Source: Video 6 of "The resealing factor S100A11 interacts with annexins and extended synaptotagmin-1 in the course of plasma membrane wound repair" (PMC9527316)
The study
The authors wound the plasma membrane of single cultured human endothelial cells with a laser, film the response by confocal microscopy, and test what the calcium-binding protein S100A11 and its possible partners, including annexins, do in it.

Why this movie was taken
It examines annexin A1 in a cell without S100A11. One S100A11-knockout EA.hy926 cell expresses ANXA1-GFP (left, cyan). The same cell is shown on the right in FM4-64 ("red fire" colour scale), a dye in the medium that cannot cross intact membranes, fluoresces strongly in lipid membranes and can enter through a wound. The matching figure gives 2.5 mM calcium in the medium. The white triangle marks the wound site at the lateral cell edge. Frames are 1.56 s apart; the printed clock (min:s) runs from -00:02 to 03:04, with ablation at time 0. Scale bar probably 10 µm, as in the matching figure; not stated for the movie.

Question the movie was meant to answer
After a laser wound in a cell lacking S100A11, do the ANXA1-GFP and FM4-64 signals change, and if so where, when and for how long?

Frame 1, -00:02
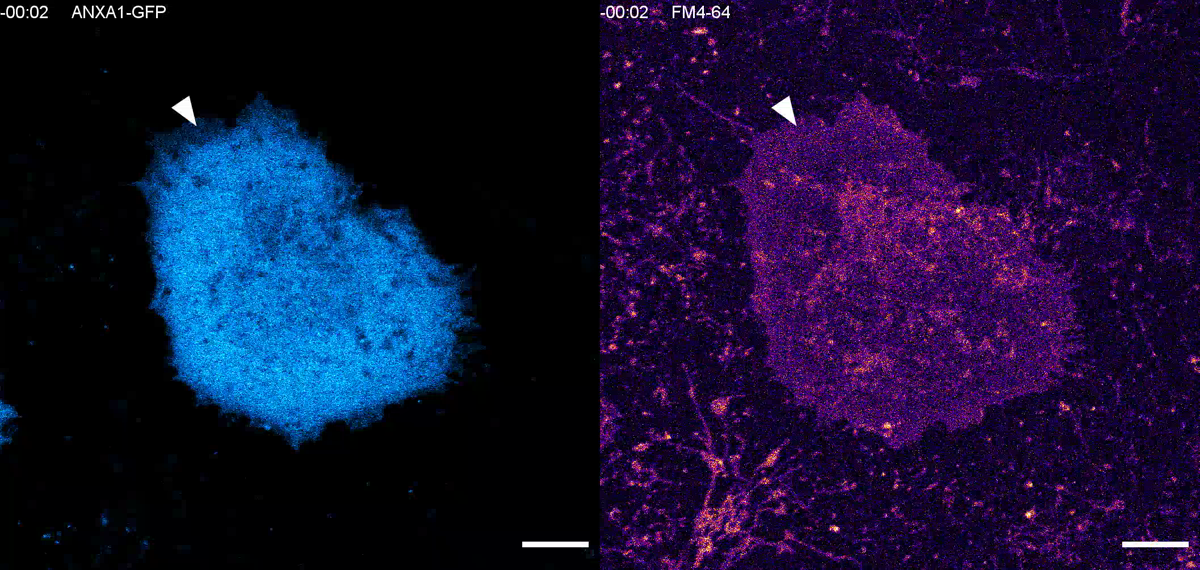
This spread endothelial cell is still intact, and its annexin A1 is in the resting, soluble state. ANXA1-GFP fills the cytoplasm without outlining the cell border. It is excluded from small spots that are probably organelles, and it is fainter toward the edge at the target site, where the cell is probably thinner. That fits low cytosolic calcium: annexin A1 binds negatively charged phospholipids, such as phosphatidylserine on the inner leaflet, only when calcium rises to bridge the two.

The plasma membrane normally keeps millimolar calcium outside and submicromolar calcium inside, so a tear lets calcium rush in and acts as its own alarm. In other cells, annexins then gather at the wound, where they can help aggregate membranes and seal the gap. S100A11, itself a calcium sensor, can bind the N-terminal region of annexin A1 and may link annexin-coated membranes together. This cell lacks it, so the experiment asks what annexin A1 can still do alone.

FM4-64 gives a modest signal over the cell surface, with brighter patches that may be membrane folds or endocytosed dye, and none concentrated at the target. It also marks membranous material around the cell. Dye entering there later would report a breach.

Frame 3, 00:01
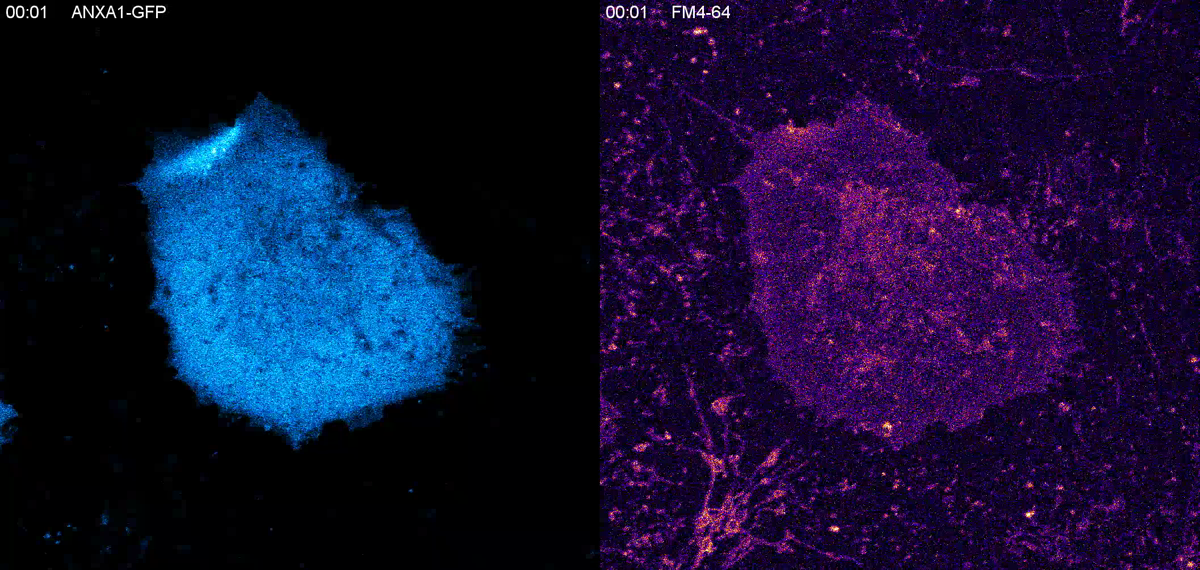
The wound has opened, and within about one frame annexin A1 has switched from soluble to concentrated beside it. ANXA1-GFP was unchanged at time 0 but now forms a bright band just inside the wounded edge. Calcium entering through the tear is probably letting annexin A1 bind nearby inner-leaflet phospholipids. The cytoplasm behind the band has dimmed, which suggests that the soluble pool nearby is being drawn down as molecules diffuse in and are captured.

The band sits inward of the outermost rim, which stays dim. Annexin arriving from the cell body may be trapped where it first meets high calcium; laser bleaching or the rim's thinness could also keep the rim faint.

FM4-64 brightens in a small patch at the target, on the outer side of the band, fitting dye entry and labelling of exposed internal membrane. So S100A11 is not needed for this first annexin A1 response, though nothing yet shows whether the wound is sealing.

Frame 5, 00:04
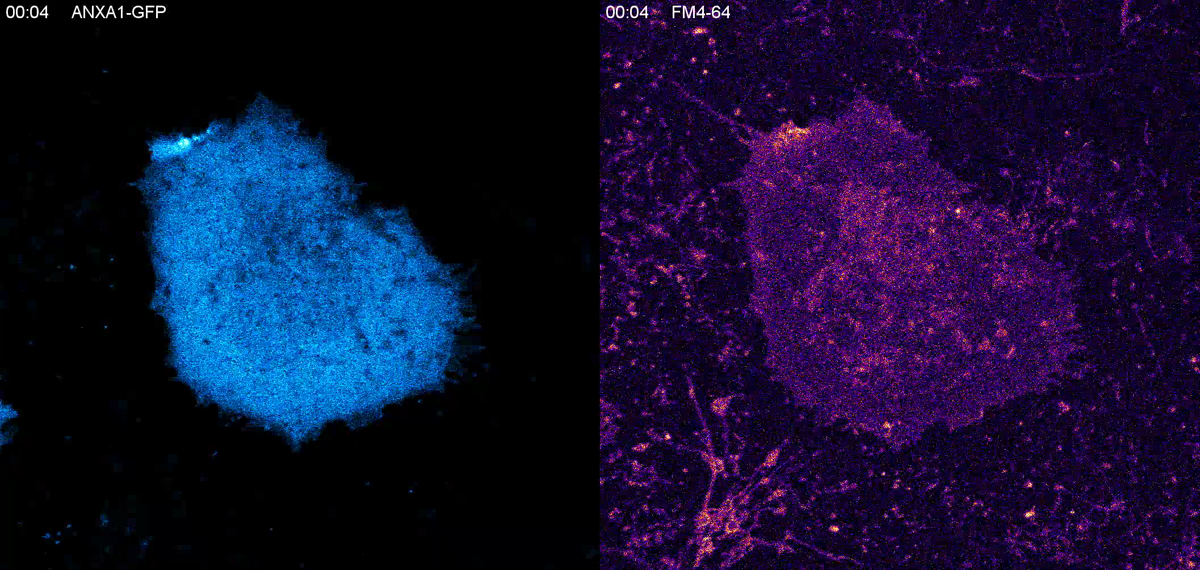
Annexin A1 binding is retreating toward the cell edge and condensing. Over about 3 s the inner ANXA1-GFP band sweeps outward at roughly 1 µm/s (taking the scale bar as 10 µm) and also along the margin, ending as a patch at the corner beside the target, with a bright focus and a beaded tail. Because the zone it leaves returns to cytoplasmic brightness or dimmer, the early binding was probably reversible. FM4-64-labelled structures just behind the band do not move with it, which favours a shrinking high-calcium zone, as the cell buffers and pumps calcium or the leak narrows, over bulk pulling of cytoplasm outward. Local sliding of annexin-bound surface membrane remains possible.

At the corner, annexin A1 now reaches the true rim, so that part was not simply too thin to show it. At the target the outermost membrane stays annexin-poor, and trapping on the way in, bleaching or lack of cytoplasm could each explain that.

FM4-64 grows brighter and broader at the target. It overlaps the inner part of the annexin patch but extends outside it, so the brightest new membrane label and the annexin lie side by side more than together. Dye is still labelling membrane there, through entry or local membrane build-up, so sealing is not yet shown.

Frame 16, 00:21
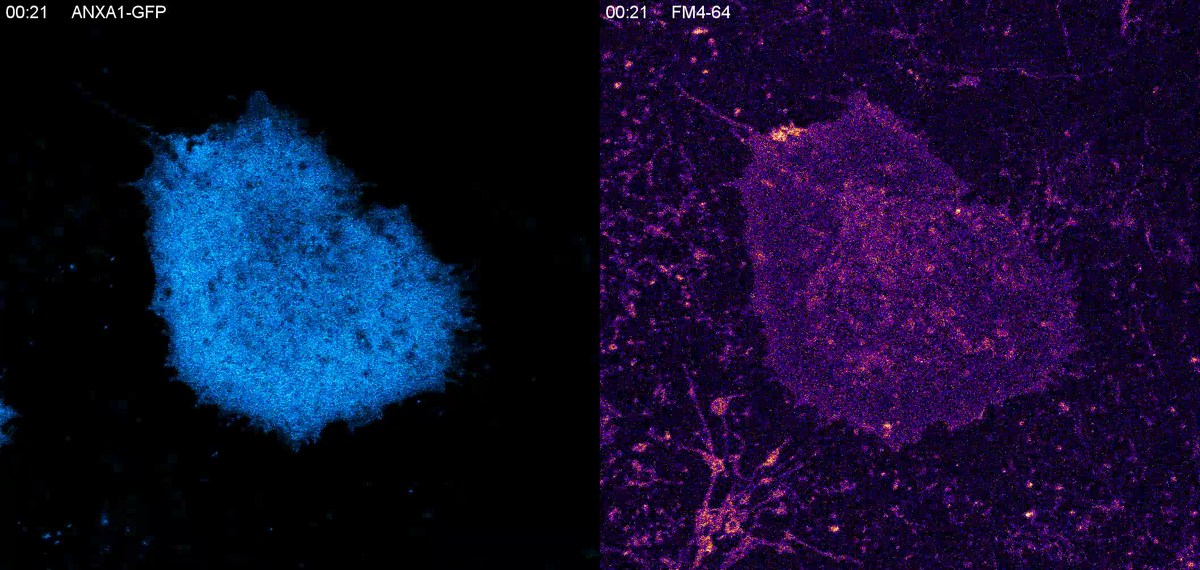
Annexin A1 has let go of the wound, and the damaged edge has settled into a new state. The main ANXA1-GFP patch shrinks to a small focus by 00:07 and is gone by 00:10. This supports reversible, calcium-dependent binding: calcium at the wound has probably fallen too low to hold annexin on phospholipid, most simply because the leak has narrowed or closed. Shedding of annexin-coated membrane could contribute, but labelled membrane clearly remains.

As the patch disperses, ANXA1-GFP appears at about 00:06 in two thin processes at the cell corner that FM4-64 already marked, and soluble annexin then fills much of the margin that was thin before wounding, so the dim margin is about a quarter smaller at 00:21. Cytoplasm has probably been pushed or has flowed toward the damaged edge, although annexin binding inside the processes is also possible.

FM4-64 contracts early into a compact rim deposit, then persists through 00:21 with little further growth and no visible spread inward. That fits little new dye entry, although dye already in membrane stays bright after sealing, so its persistence does not show an open wound. Dark pockets excluding ANXA1-GFP appear beside or within this deposit, perhaps folds or vesicles left by repair. Without S100A11, annexin A1 accumulation at this wound lasts only seconds.

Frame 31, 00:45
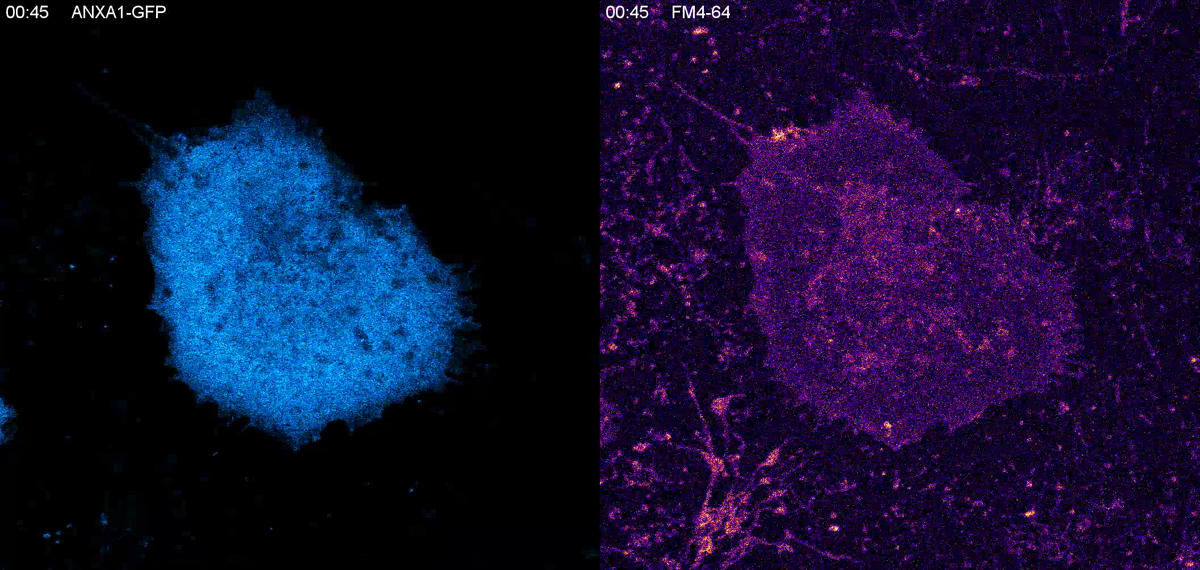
The cell is in a quiet phase in which annexin A1 stays soluble and the wounded edge slowly remodels. From 00:21 to 00:45 ANXA1-GFP does not gather at the rim again and no new band forms farther in. Calcium there has therefore probably stayed below the level annexin A1 needs to hold phospholipid, which argues against a large renewed leak.

The FM4-64 deposit stays at the wound but becomes somewhat smaller and patchier, with no spread into the cell. That strengthens the case that little dye is still entering. Labelled membrane may be slowly dispersing, being taken in or being shed, though bleaching could contribute because FM4-64 also fades slightly elsewhere.

The dark pockets that excluded ANXA1-GFP become less distinct, leaving a ragged, dimmer margin; they may have filled with cytoplasm or opened to the outside. The rest of the cell stays spread and keeps its annexin A1, so without S100A11 it has survived this wound so far, probably resealed.

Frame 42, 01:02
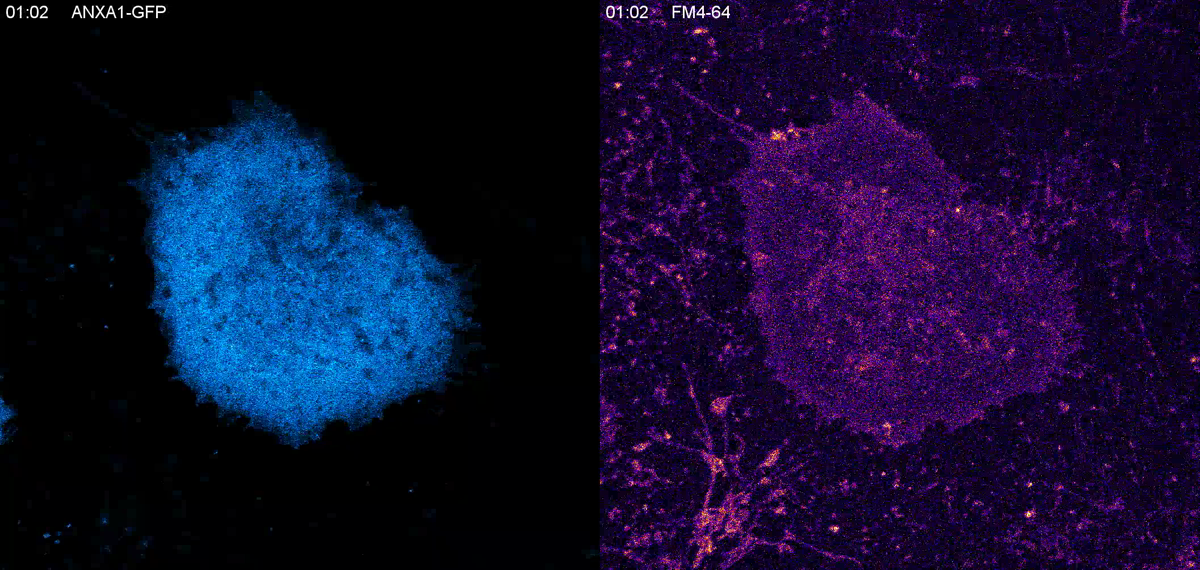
The cell remains in its quiet, probably resealed state: annexin A1 stays soluble, and only the wounded margin still changes slowly. From 00:45 to 01:02 ANXA1-GFP forms no new band or rim patch, so there is no sign of another calcium rise large enough to recruit it. The FM4-64 deposit stays at the rim as a few small clumps, without spreading inward, which again fits little or no further dye entry.

The cytoplasm beside the wound thins. ANXA1-GFP fades in a strip just inside the rim, leaving a small beaded remnant, and also fades from the thin processes at the corner, while the FM4-64 deposit holds its position. The thin margin is now about as extensive as before the wound, so the cytoplasm that moved into it after injury is probably withdrawing, perhaps through local cortical contraction; slow flattening of the edge could look the same. The slight overall GFP decline may be bleaching, because the cell keeps its spread shape and shows no sudden loss of soluble annexin.

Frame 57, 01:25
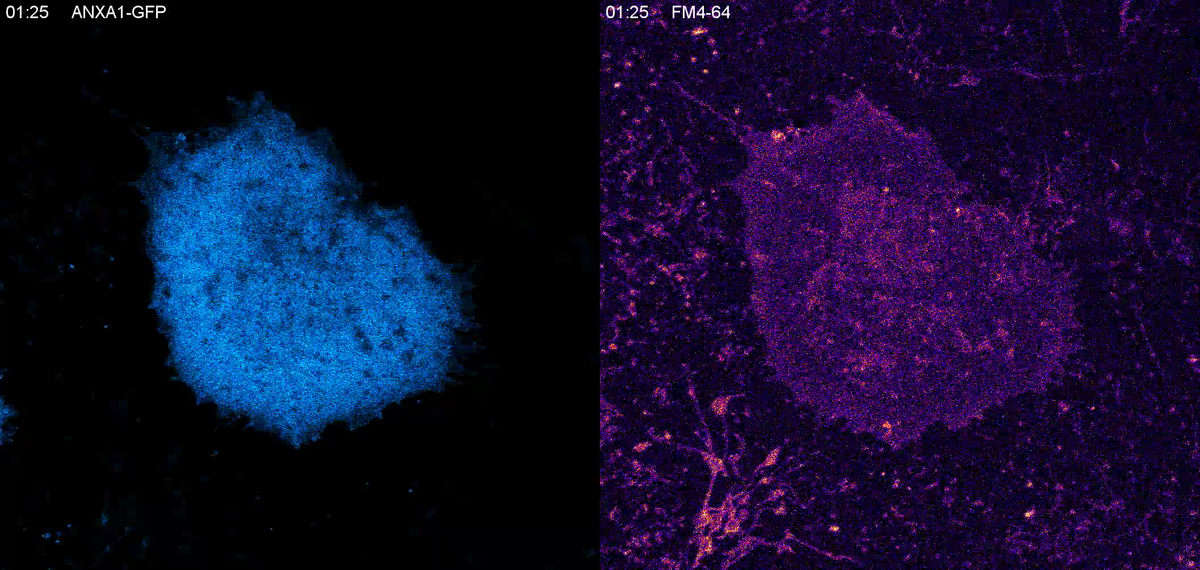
The cell stays in its probably resealed state, with annexin A1 still soluble, while the damaged margin continues to be cleared or remodelled. ANXA1-GFP forms no new band or rim patch between 01:02 and 01:25. Calcium beside the wound has therefore probably stayed below the level annexin A1 needs, more than a minute after its brief recruitment ended.

The FM4-64 deposit shrinks gradually from a few clumps to mainly one small clump at the rim, with no labelled trail leading inward. FM4-64 elsewhere on the cell fades little over this interval, so bleaching alone now explains the local loss less well. Shedding, endocytosis or lateral spreading of the labelled membrane could each account for it, and these frames cannot separate them.

The thinned strip beside the wound persists and widens slightly, leaving the small ANXA1-GFP bead outside the denser cytoplasm. This fits slow local retraction or flattening; the rest of the cell remains spread.

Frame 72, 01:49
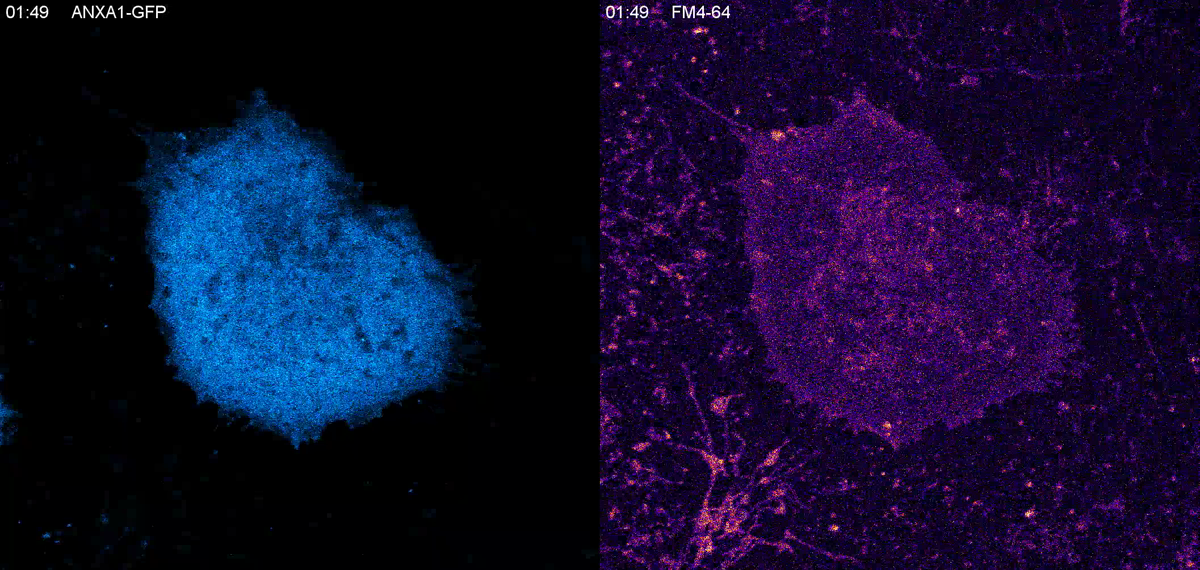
The cell holds its probably resealed state, now about 100 s after annexin A1 left the wound. ANXA1-GFP stays soluble from 01:25 to 01:49, forming no new band or rim patch, so there is still no sign of a calcium rise large enough to bring it back. Cytoplasmic GFP falls by only 2-3%, with a similar small dip in FM4-64, so the soluble pool shows no measurable loss through the wound.

The FM4-64 deposit remains one small clump at the rim, with little further loss and no inward spread. Clearance of the labelled membrane has therefore slowed, and what is left may be anchored there.

Beside it, the ANXA1-poor strip persists and widens slightly, with the small bead still outside the denser cytoplasm. FM4-64 still labels the strip out to the rim, so membrane remains there. That favours thinning of the cytoplasm between membranes over withdrawal of the cell edge itself. The neighbouring tip narrows into a finer point, which could be ordinary edge activity.

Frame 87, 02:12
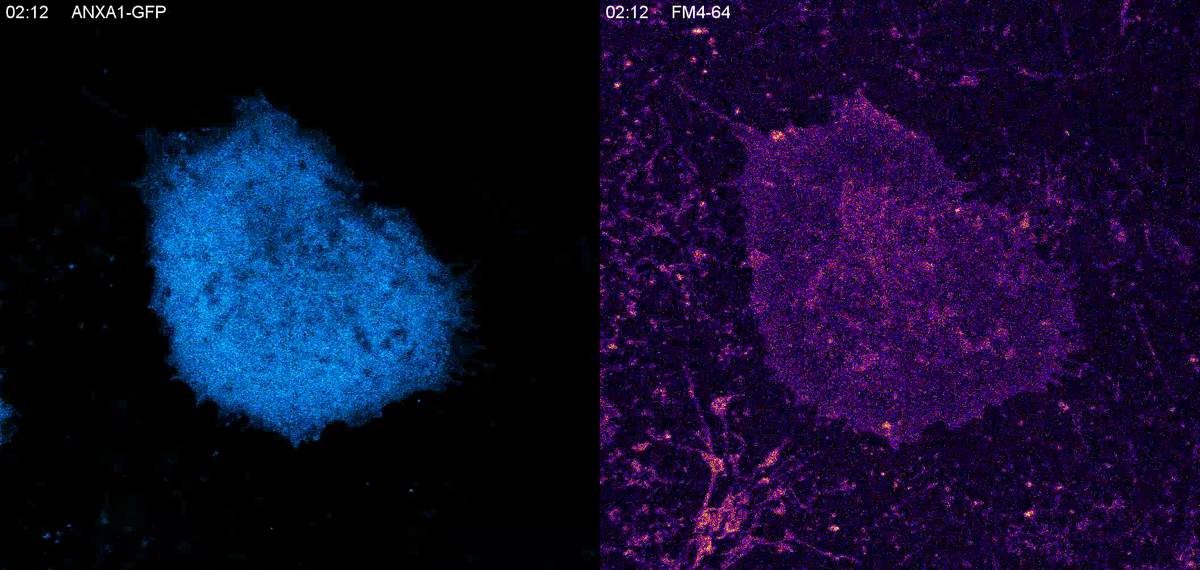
The cell stays in its probably resealed state, with little change beyond ordinary edge remodelling. ANXA1-GFP remains soluble from 01:49 to 02:12 and gathers nowhere along the edge, so two minutes after annexin A1 left the wound there is still no sign of calcium rising enough to recall it. The FM4-64 deposit holds as one small clump at the rim without spreading inward. This residual membrane is probably anchored there, though persistent dye cannot itself prove a seal.

The ANXA1-poor strip and its small bead also persist, so this stretch of the margin has not refilled with cytoplasm. The neighbouring tip, which had narrowed, now broadens on the side facing the wound; its point dims while its base and flank gain ANXA1-GFP, as if cytoplasm spreads sideways into it. That reversal supports ordinary edge activity over progressive retraction from the wound. Deeper in the cell, the spaces that exclude annexin A1, probably organelles, keep their places and shapes, so the wound has not visibly disturbed the interior.

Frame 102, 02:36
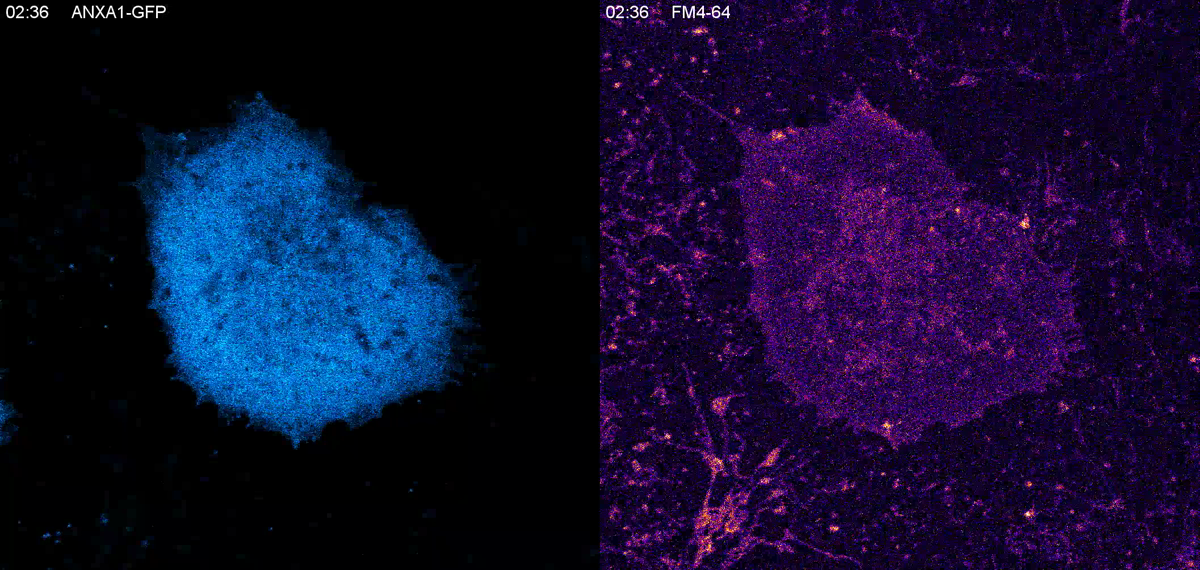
The cell remains in its steady, probably resealed state, with no new wound response. From 02:12 to 02:36 ANXA1-GFP stays soluble and forms no new band or patch, so nearly two and a half minutes after the main recruitment ended, there is still no sign of a calcium rise large enough to repeat it. The cell's outline holds, and FM4-64 does not spread inward from the rim.

The ANXA1-poor strip beside the wound also persists, and its small ANXA1-GFP bead lies within about 1 µm of the residual FM4-64 clump. The bead stands out only because the strip around it is thin: it is no brighter than the deeper cytoplasm, at about three quarters of that level. It may therefore be cytoplasm trapped in a fold or bleb of membrane left by repair, although a little annexin still held on that membrane, for example where calcium cannot be cleared, is not excluded.

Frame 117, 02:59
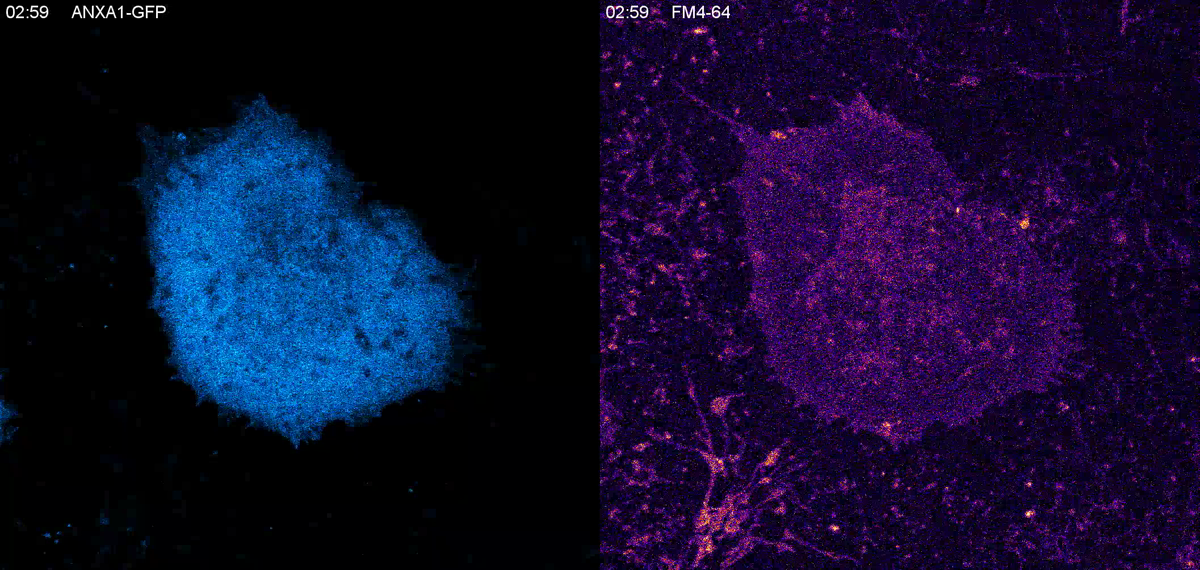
The cell ends the recording much as it was at 02:36, probably resealed and with annexin A1 still soluble. Between 02:36 and 02:59, ANXA1-GFP forms no new band or rim patch, the FM4-64 clump stays at the rim without spreading inward, and the cell keeps its spread shape. A dip of a few percent in GFP is cell-wide and shared by FM4-64, including outside the cell, so it does not point to loss of annexin.

The small ANXA1-GFP bead also persists beside the FM4-64 clump, while the strip around it remains poor in annexin. A bead that stays put this long is probably in a pocket or membrane remnant anchored at the repaired edge, but its position does not say whether its annexin is bound or exchanging.

Taken together, annexin A1 in this cell without S100A11 responded within seconds and its main patch left the wound by about 10 s, whereas FM4-64-labelled membrane lingered for minutes. FM4-64 inside the cell never rose. In the study's movie of a knockout cell without this construct, dye fills the cytoplasm to about 2.5 times its starting level, so added annexin A1 may be what let this cell seal, although two single wounds cannot prove it.

